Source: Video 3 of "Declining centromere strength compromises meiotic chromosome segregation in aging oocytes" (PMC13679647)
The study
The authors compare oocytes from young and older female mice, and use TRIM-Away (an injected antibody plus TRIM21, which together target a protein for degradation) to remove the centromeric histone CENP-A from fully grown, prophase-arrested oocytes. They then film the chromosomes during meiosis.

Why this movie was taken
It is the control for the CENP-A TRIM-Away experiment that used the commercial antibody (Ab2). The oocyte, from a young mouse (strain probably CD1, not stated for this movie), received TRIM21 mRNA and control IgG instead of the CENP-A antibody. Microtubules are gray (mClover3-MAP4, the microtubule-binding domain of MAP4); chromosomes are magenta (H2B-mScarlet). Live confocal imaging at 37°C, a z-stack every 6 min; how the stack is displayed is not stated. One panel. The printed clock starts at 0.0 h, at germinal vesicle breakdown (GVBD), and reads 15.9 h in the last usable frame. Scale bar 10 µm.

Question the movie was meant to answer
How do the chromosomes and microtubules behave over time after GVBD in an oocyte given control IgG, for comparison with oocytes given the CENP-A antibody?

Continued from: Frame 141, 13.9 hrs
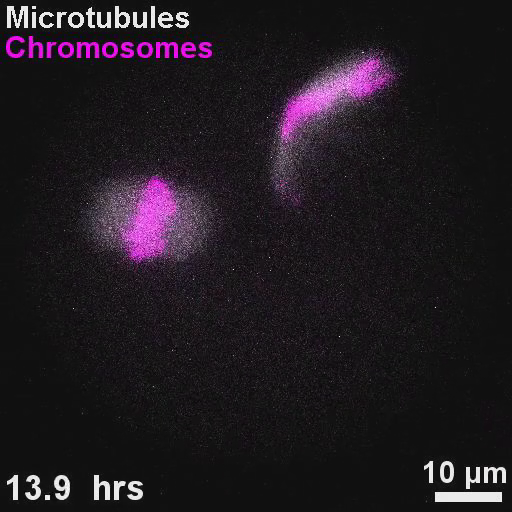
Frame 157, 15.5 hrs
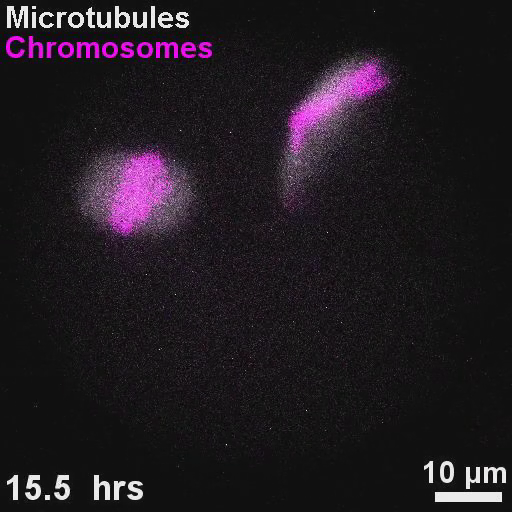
The oocyte is still holding its metaphase II-like state, now for about 5.8 h, as expected if Emi2-type restraint keeps APC/C inactive without fertilisation. Sister chromatids have not separated into two sets. The H2B-marked plate has looked deeper since about 14.2 h, ending near 6.5–7 µm, while the MAP4-marked spindle appears slightly shorter, under 19 µm. A tilt toward or away from the viewer probably explains both, though slightly looser alignment cannot be excluded; no chromosome leaves the plate.

The plate turns by roughly 10° and drifts with the spindle about 5 µm, obliquely to its axis, so that the spindle now lies about 18 µm from the cell's centre, on the opposite side from where it was assembled. The gap to the MAP4 strip widens to about 13 µm, again suggesting mechanical uncoupling from the outer set.

The outer chromosomes stay condensed and form no bipolar spindle, but MAP4 spreads somewhat into the hollow beneath them, perhaps by microtubule growth or a depth change. The H2B patch stays at the strip's free end as the strip moves, supporting real chromatin there. Abscission remains unproven.

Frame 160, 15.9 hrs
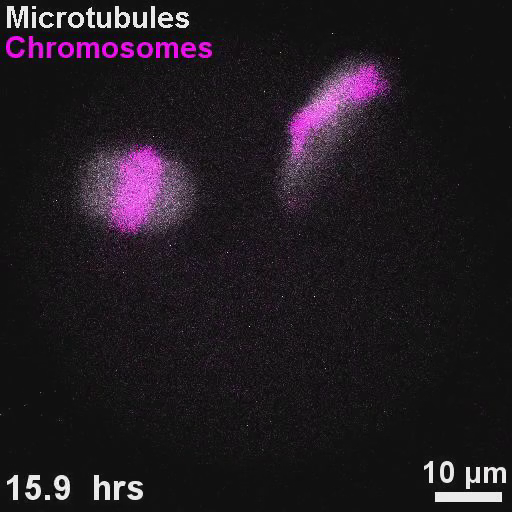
The oocyte is still holding its retained chromosomes in a metaphase II-like state, now about 6.2 h after the plate first tightened and without sister separation, which is what Emi2-type restraint predicts in an unfertilised egg. The H2B-marked plate turns by about 10° and thins from roughly 6.5 to 5.5–6 µm, while the MAP4-marked spindle stays near 18 µm and hardly drifts. This partial reversal favours tilt or small chromosome oscillations over progressive loss of alignment.

The outer set does not visibly change: it remains condensed, with microtubules along it and no bipolar spindle. Faint H2B persists at the strip's free end, so a small chromosome there still cannot be excluded, and abscission remains unproven.

Overall, this control IgG oocyte aligned its bivalents, separated homologs about 7.4 h after GVBD, and built a lasting second spindle. TRIM21 with control IgG therefore did not block these steps here, although one oocyte cannot establish normal timing or accurate segregation, and CENP-A itself was not imaged.

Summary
A mouse oocyte halves its chromosome number with a spindle built without centrioles. After GVBD (0.0 h), this oocyte condensed its chromatin and spread the chromosomes in a ring around a growing microtubule ball by 1.5 h. The ball lengthened into a broad-ended bipolar spindle about 28 µm long by about 3 h, which later compacted to about 25 µm. Bivalents then repeatedly aligned, strayed and regrouped, probably while kinetochore attachments were corrected, and formed their cleanest plate at 6.7 h. From 4.2 to 7.1 h the spindle moved from about 6 to 22 µm from the centre of a nearly stationary cell, so it truly migrated toward the cortex.

Homologs were clearly apart by 7.4 h. The anaphase spindle swung rapidly from 7.6 to 8.2 h, the sets separated to about 20 µm, the midzone compacted, and by 8.7 h there were two microtubule masses, with the outer set probably in a polar body. The inner set built a second spindle by 9.2 h and a compact plate by 9.7 h. This spindle moved pole-first across the egg, from 17 to about 33 µm from the outer set by 12.6 h. It held a metaphase II-like state until 15.9 h, fitting Emi2-type restraint of APC/C, while the outer set stayed condensed without a bipolar spindle.

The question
Answered for this oocyte. The movie shows unorganised chromatin (0.0 h), a microtubule ball (1.0–1.5 h), a bipolar spindle (2.8 h), fluctuating alignment (4.7 h), a plate (6.7 h), homolog separation (7.4–7.5 h), central spindle (7.8–8.2 h), and a lasting second spindle (9.2–15.9 h). TRIM21 with control IgG therefore did not prevent these steps. Two other control oocytes of the study (Videos 5 and 15) also aligned their chromosomes and separated homologs, by about 7.6 and 8.6 h. The CENP-A Ab2 oocyte (Video 4) instead kept chromosomes scattered along its spindle until about 8 h, yet still entered anaphase by about 8.7 h. One oocyte per condition cannot give normal variation. CENP-A, kinetochores and membrane are not labelled and individual chromosomes overlap, so segregation accuracy and abscission remain unknown.

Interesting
1. The anaphase spindle pivots near its outer end (7.6–7.9 h), the inner set moving about 8–11 µm per frame and the outer only 2–4 µm. Turning of the whole egg in the image plane would move the outer set far more, so forces on the spindle itself are likelier, perhaps cortical actomyosin holding one set as in meiosis II (PMC8448345). Controls in Videos 5 and 15 also swing. The swing is clear; its cause is uncertain. Image F-actin, myosin and membrane together, then inhibit myosin II.

2. MAP4 reporter on the anaphase spindle peaks at two to three times its level on either metaphase-like spindle (7.8–8.5 h against 4.7 and 10.1 h), and rises about twofold in Videos 4, 5 and 15. It is thus a regular anaphase event that persists after CENP-A targeting. Denser midzone bundles or tighter MAP4 binding as Cdk1 falls could explain it. Compare tubulin and MAP4 intensities in summed z-stacks, with a Cdk1 activity sensor.

3. Faint H2B appears toward the free end of the outer set's persistent MAP4 strip from 12.5 h and strengthens until the end. The signal is real, but whether it is a whole chromosome is uncertain. In Video 5 the presumed polar body chromosomes also scatter along such microtubules, so a displaced polar body chromosome is plausible. Count kinetochores with CREST or CENP-C staining after filming, using a membrane marker to establish which compartment it occupies.

